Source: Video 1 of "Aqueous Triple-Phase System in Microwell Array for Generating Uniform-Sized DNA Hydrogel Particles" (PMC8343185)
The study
A cell-free system. Three synthetic DNA strands that can pair into Y-shaped motifs with sticky ends are loaded in dextran solution into a PDMS microwell array. A PEG solution with magnesium ions and spermine is then flowed over it, leaving dextran droplets in the wells surrounded by PEG. The device is heated to 75°C for 1 min and left to cool (one annealing round). The authors study how DNA gel particles form.

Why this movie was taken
To look inside the droplets after the first annealing round. The text links these movies to samples with 2.5 µM spermine (the usual level is about 1.25 µM). Green should be Oligreen, a dye for single- and double-stranded DNA that is brighter on double-stranded DNA. Spinning-disk confocal, one view of several droplets; well size and DNA concentration are not stated for this movie. Played in real time; frame interval not given. Scale bar 100 µm.

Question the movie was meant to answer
What does the DNA inside the droplets do after the first annealing round, and does its position or form change with time?

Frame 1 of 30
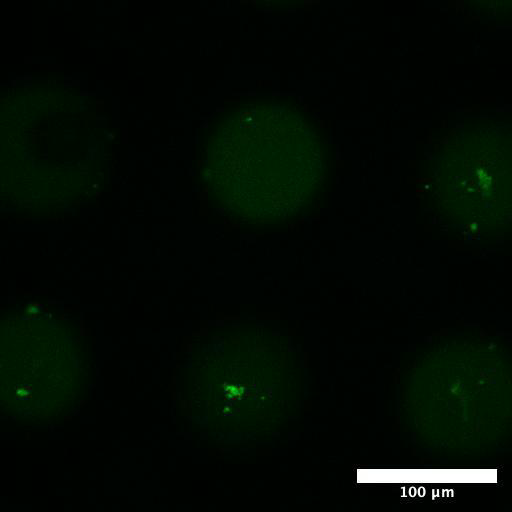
Each droplet is a dextran-rich compartment, here roughly 80-90 µm wide, surrounded by PEG. DNA often prefers the dextran phase in such two-phase mixtures, although salt and polymer composition can change this [PMC4390863], so the droplet works as a container without a membrane. Heating should melt the strands apart. On cooling, their stems pair into Y motifs and the shorter sticky ends then link Y to Y into a network. Magnesium and spermine, supplied from the PEG side, neutralise the phosphate backbone, and spermine can also bridge and condense DNA. The movie asks whether DNA assembled in one round stays fixed, drifts, merges or reshapes.

The DNA has already split into two states. Oligreen fills the droplets with a weak, diffuse signal while the PEG stays nearly dark, so dissolved or finely dispersed DNA is retained inside. Condensed DNA forms bright, ragged clumps up to about 20 µm across, and in the lower-right droplet a dimmer, elongated aggregate about 30 µm long; some have smaller pieces nearby and others lie at droplet edges. Their uneven outlines suggest small gel pieces that stuck without rounding up, as liquid drops would. Droplets differ: one shows only a speck or two, although a single optical section could miss clumps at other depths. Another has a dim central region, possibly a PEG-rich inclusion. Motion cannot be judged yet.

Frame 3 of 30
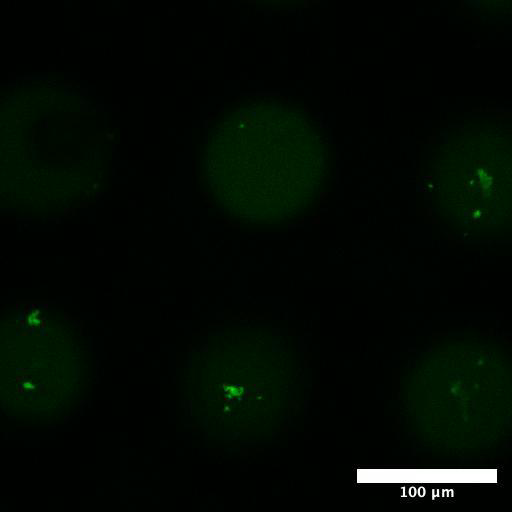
Condensed DNA is not fixed in place: loose gel pieces are being carried inward while the largest clumps stay put. In several droplets, pieces near the rim move about 2-13 µm toward the middle, steadily over both steps, and small fragments beside two central clumps also edge closer. The one speck in the nearly empty droplet moves more sideways than inward.

Opposite directions within the same view rule out stage drift, and Brownian motion would hardly move micrometre-sized pieces so consistently. Slow circulation inside the dextran probably sweeps them, driven perhaps by residual heat or by PEG flowing past. Pieces settling along the curved bottom of a droplet would also converge. The rim clump at lower left sharpens and reveals a forked outline as it moves, so it probably changes depth or turns as well.

Clumps that move keep a ragged form, and no fusion is clear, which supports solid-like gel. Collection at the centre could explain the large aggregates there.

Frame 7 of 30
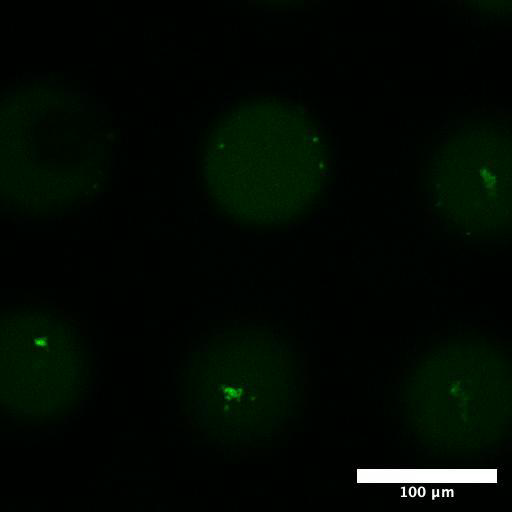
The gel pieces are travelling in three dimensions through the dextran. In the lower-left droplet, the rim clump goes about 17 µm further inward and turns from a forked shape to a compact, brighter one, probably by tumbling. Its partner fades within two frames and disappears without reaching it, so it most likely left the optical section rather than merged or dissolved. In both right-hand droplets, small pieces close in on the central aggregates and then vanish. They may have stuck or changed depth, but the aggregates do not visibly grow.

The "nearly empty" droplet was not so sparse after all: two more specks come into focus at its edge, while the first moves about 20 µm along the rim. Pieces appearing at the rim and being lost further in suggest a circulating roll, possibly thermal or driven by shear from PEG, though sinking along a curved bottom is still possible. The large central clumps barely move, so they may be resting on a surface or sitting where flow is slow.

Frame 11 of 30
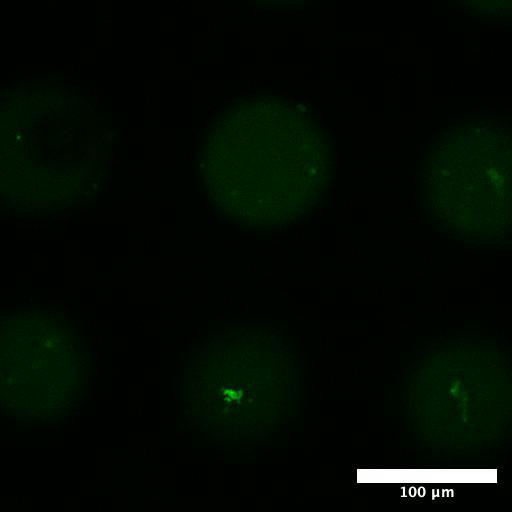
Most of the loose gel is still circulating through the dextran, and large pieces now join in. The lower-left clump stays bright for two more frames, drifting about 7 µm toward the rim in all, then blurs and nearly vanishes. It is most likely leaving the optical section, since the clump in the neighbouring droplet keeps its brightness, which argues against general bleaching; melting would not explain the blurring drift so simply.

In the upper-middle droplet, all three specks are swept toward the same side: one travels about 20 µm outward to the rim and dims, while two on the far side move about 8 µm inward. At this level the flow crosses the droplet rather than converging on its middle. Settling down a curved bottom cannot easily produce outward travel, so internal flow becomes more likely; its driver is still unknown. Fresh pieces enter near the rims of several droplets, including one moving about 13 µm inward in two frames.

The upper-right aggregate also shifts about 5 µm and fades, so my earlier "barely move" no longer fits it. The two aggregates in the lower-middle and lower-right droplets hold their place, probably settled or attached. The lower-right one brightens by about a quarter without visibly widening and with no piece arriving, so it is probably coming slowly into focus. No fusion is visible.

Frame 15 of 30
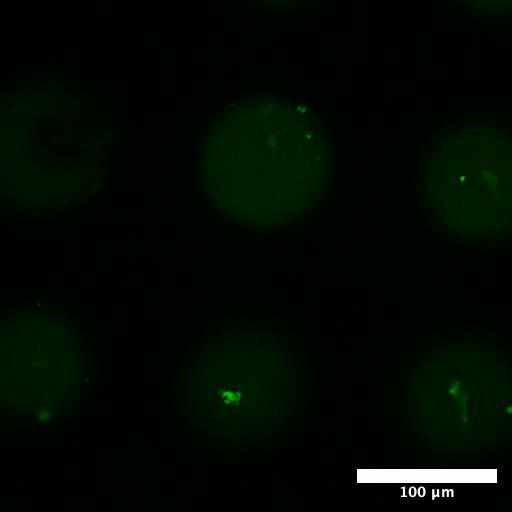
The dextran is still carrying DNA gel pieces along curved, three-dimensional paths, with outward and inward legs at the same time. In the upper-middle droplet one speck travels about 13 µm to the lower rim and then vanishes. The piece at the opposite rim sharpens with almost no sideways movement, as expected if it is being carried vertically along the edge, and a blurred clump starts to emerge further inside, so gel is also rising or sinking into the section there. In the upper-right droplet a speck moves about 12 µm inward, slows and brightens. Its neighbour disappears just before, so they may have joined, but a change of depth is equally possible; the large aggregate there keeps fading.

The lower-left clump is lost, and within two frames another appears at the far rim, more than 50 µm away. It is probably a different piece, since nothing links the two. A bright piece also enters at the lower-right rim. These rim arrivals favour recirculation over new assembly, because the diffuse DNA signal does not visibly drop. The lower-middle and lower-right aggregates hold their place and stay ragged, while the lower-right one brightens further with no piece reaching it.

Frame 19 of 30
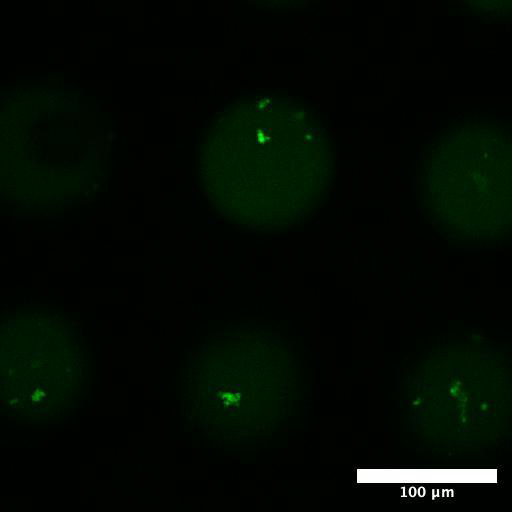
The circulating dextran is now drawing gel pieces inward from several sides of the same droplet, as a ring-shaped (toroidal) roll would do at the level where it turns toward the axis. In the lower-left droplet, the large clump moves about 15 µm inward while specks at two other rim positions also come in. In the lower-right droplet, one piece travels about 18 µm inward, another enters from the opposite side and a third appears at the upper rim. A speck entering the upper-right droplet also heads inward, covering about 19 µm, and the faded aggregate there shifts by about 7 µm.

In the upper-middle droplet, two pieces sharpen and brighten greatly while moving only about 5 and 8 µm sideways, so they are probably moving vertically into focus; perhaps the optical section cuts that droplet at another level of the roll.

The possible joining I raised in the upper-right droplet gains no support: the bright speck simply fades. The lower-middle and lower-right aggregates remain ragged and in place, and no incoming piece has reached them. The lower-right one still brightens, which therefore cannot come from the pieces now arriving and is more likely a change of focus. Inward delivery could feed the aggregates, but growth is not yet shown.

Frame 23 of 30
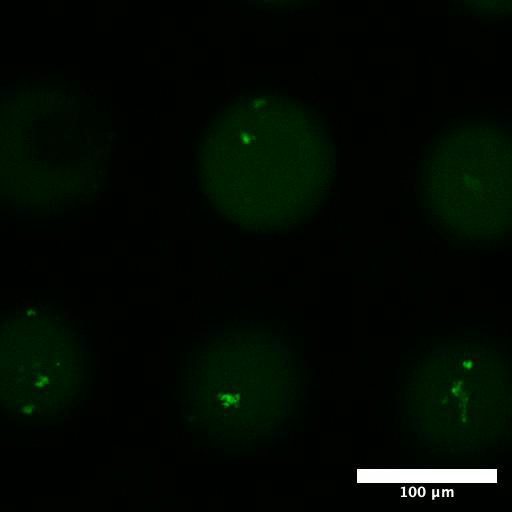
The dextran flow keeps its inward, roll-like pattern in the lower droplets, and the DNA pieces ride it as rigid gel. In the lower-right droplet, the piece from the upper rim sharpens and travels about 20 µm toward the middle at a steady pace, so the flow is not visibly dying down. Another comes in about 20 µm from the side and dims while still short of the fixed aggregate. It is probably changing depth as it nears the axis; whether it will pass or stick cannot be told yet. In the lower-left droplet, the large clump moves about 10 µm further inward while fresh pieces appear at two rim positions.

I read the motion in the upper-middle droplet as mainly vertical, but its brightest piece now slides about 11 µm sideways and slightly outward, keeping its side knob: carried, not reshaped. Two specks there fade almost in place, which fits vertical exit. The faded upper-right aggregate drifts about another 7 µm, so it is carried too. The lower-middle and lower-right aggregates neither grow nor round up.

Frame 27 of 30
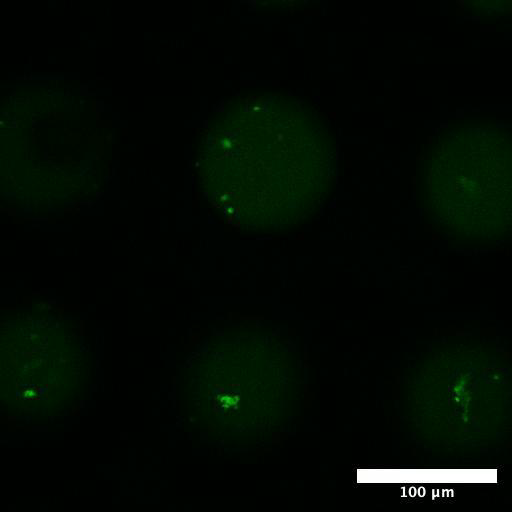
The dextran flow now carries DNA gel inward in the lower droplets and outward in the upper-middle one, which fits my guess that the section cuts these droplets at different levels of the circulation. In the upper-middle droplet, the brightest piece moves about 14 µm toward the rim, and two new specks sharpen while also heading outward. All three go toward the same side, however, so a current sweeping across that droplet would explain them as well as a ring-shaped outflow.

In the lower-left droplet, pieces from opposite rims travel about 11 and 17 µm inward, while the large clump blurs and is lost within two or three frames. The nearby rim piece stays bright, so the clump probably left the section rather than dissolved.

In the lower-right droplet, two incoming pieces now come up against the elongated aggregate, the first to reach one. The piece from the upper rim slows, dims and lies against its upper end, while the smaller one from the side continues inward, brightens and stops beside its middle. They may have stuck or be at another depth; lasting attachment is not shown. The lower-middle aggregate stays put, still ragged.

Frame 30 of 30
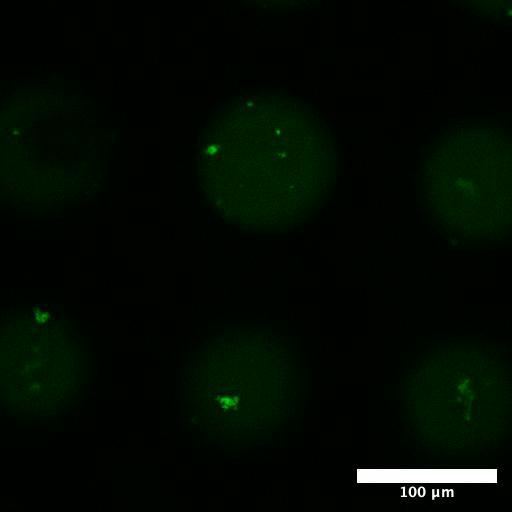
The dextran is still flowing at the end of the movie. In the upper-middle droplet, gel pieces sharpen well inside while its brightest piece moves about 11 µm to the rim, the top speck drifts along the rim and slightly outward, and the two lower rim specks fade. Entry nearer the axis and loss at the edge fit the outward level of a ring-shaped roll, but the larger movements all point to the same side, so a one-sided or tilted circulation fits too. In the lower-left droplet the flow runs inward: a large ragged clump comes into focus at the rim and moves about 7 µm inward, while the opposite piece moves inward and dims. It appeared too soon and too far away to be the clump just lost near the middle. A speck entering the upper-left droplet also moves about 12 µm inward.

In the lower-right droplet, the whole elongated aggregate dims by about a third as its upper end swings about 4 µm sideways, and the small piece beside it brightens briefly, then fades with it. A shared change of depth is the likeliest cause, so attachment is neither supported nor excluded, and this aggregate is not truly fixed. The lower-middle aggregate is unchanged. Over the movie, the loose DNA gel changes position, not form; what drives the flow remains unknown.

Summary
Each dextran droplet retains DNA without a membrane. From the first frame, the DNA is present as a diffuse Oligreen-stained pool, dissolved or finely dispersed, and as ragged condensed clumps. This fits Y motifs linked by sticky ends and compacted by magnesium and spermine, although the assembly itself was not filmed. Times are frame numbers because the interval is unknown.

From frame 3, loose pieces drift in common directions, carried by flow inside the droplets. Throughout the movie, most pieces in the lower-left, lower-right and upper-right droplets enter at rims, move inward from different sides and leave the optical section. The upper-middle droplet differs: its pieces are swept mainly toward one side, crossing the droplet in frames 7-14 and heading outward in frames 25-30. A ring-shaped roll cut at different levels, or a tilted one, could explain both, but its driver is unknown.

The large aggregates are not all fixed. The lower-middle one only creeps about 8 µm, but the upper-right one fades and then drifts about 20 µm (frames 12-30). The lower-right one brightens steadily to about frame 20, stays bright, then dims in frames 28-30, probably by moving through focus. Clumps stay ragged throughout, and the diffuse DNA signal persists.

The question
The movie answers this partly. Position clearly changes: after one annealing round, condensed DNA is mobile, with loose pieces travelling 10-30 µm while in view (frames 1-6 and 16-30) and some large aggregates moving slowly. Form changes little: clumps turn and go in and out of focus, but none visibly rounds up like a liquid drop (compare frames 1, 15 and 30). Other Y-motif condensates are liquid and fuse in a warm range but become gels below it [PMC10044877], so this favours solid-like gel, without measuring its stiffness.

Joining is unresolved here. Two pieces come up against the lower-right aggregate (frames 25-27), and small pieces near the lower-middle one come closer and are gone by frame 15, but a single optical section cannot exclude depth change. In the companion movie of the same study, two pieces reach one central aggregate (frames 14 and 24) and stay with it to the end; its area grows by about theirs and it does not round up. Flow can therefore deliver pieces that stick. How the gel first formed is not shown.

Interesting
1. Droplets may circulate their own gel. Tracked pieces in the lower-left, lower-right and upper-right droplets move inward by about 1-2 µm per frame on average, whereas those in the upper-middle droplet share a sideways drift. I am fairly sure of flow, less of its shape. Residual heat, PEG flow and water loss into the PDMS, which is known to dry PEG/dextran mixtures [PMC12825336], are all possible drivers. Track inert beads in 3D, with PEG flow stopped and temperature held constant.

2. The upper-middle droplet's visible cross-section widens from about 83 to 91 µm between the ends of the movie and the upper-right one by a similar amount, while the lower-left and lower-right ones narrow by about 4-6 µm. Opposite changes argue against all droplets swelling together. A slow focus shift cutting droplets above or below their widest level could give both, and could help explain why the upper-right aggregate fades while the lower-right one brightens; exchange of water or shape change is still possible. I have low confidence; repeated z-stacks of droplet volume would test this.

3. The lower-right aggregate's upper end shifts about 6 µm between frames 23 and 30 while its lower end moves about 2 µm, just as two pieces arrive beside it. It may be pivoting, bending in the flow or carrying newly attached pieces. I have low to moderate confidence; two-colour gel pieces and fast z-stacks could separate these.

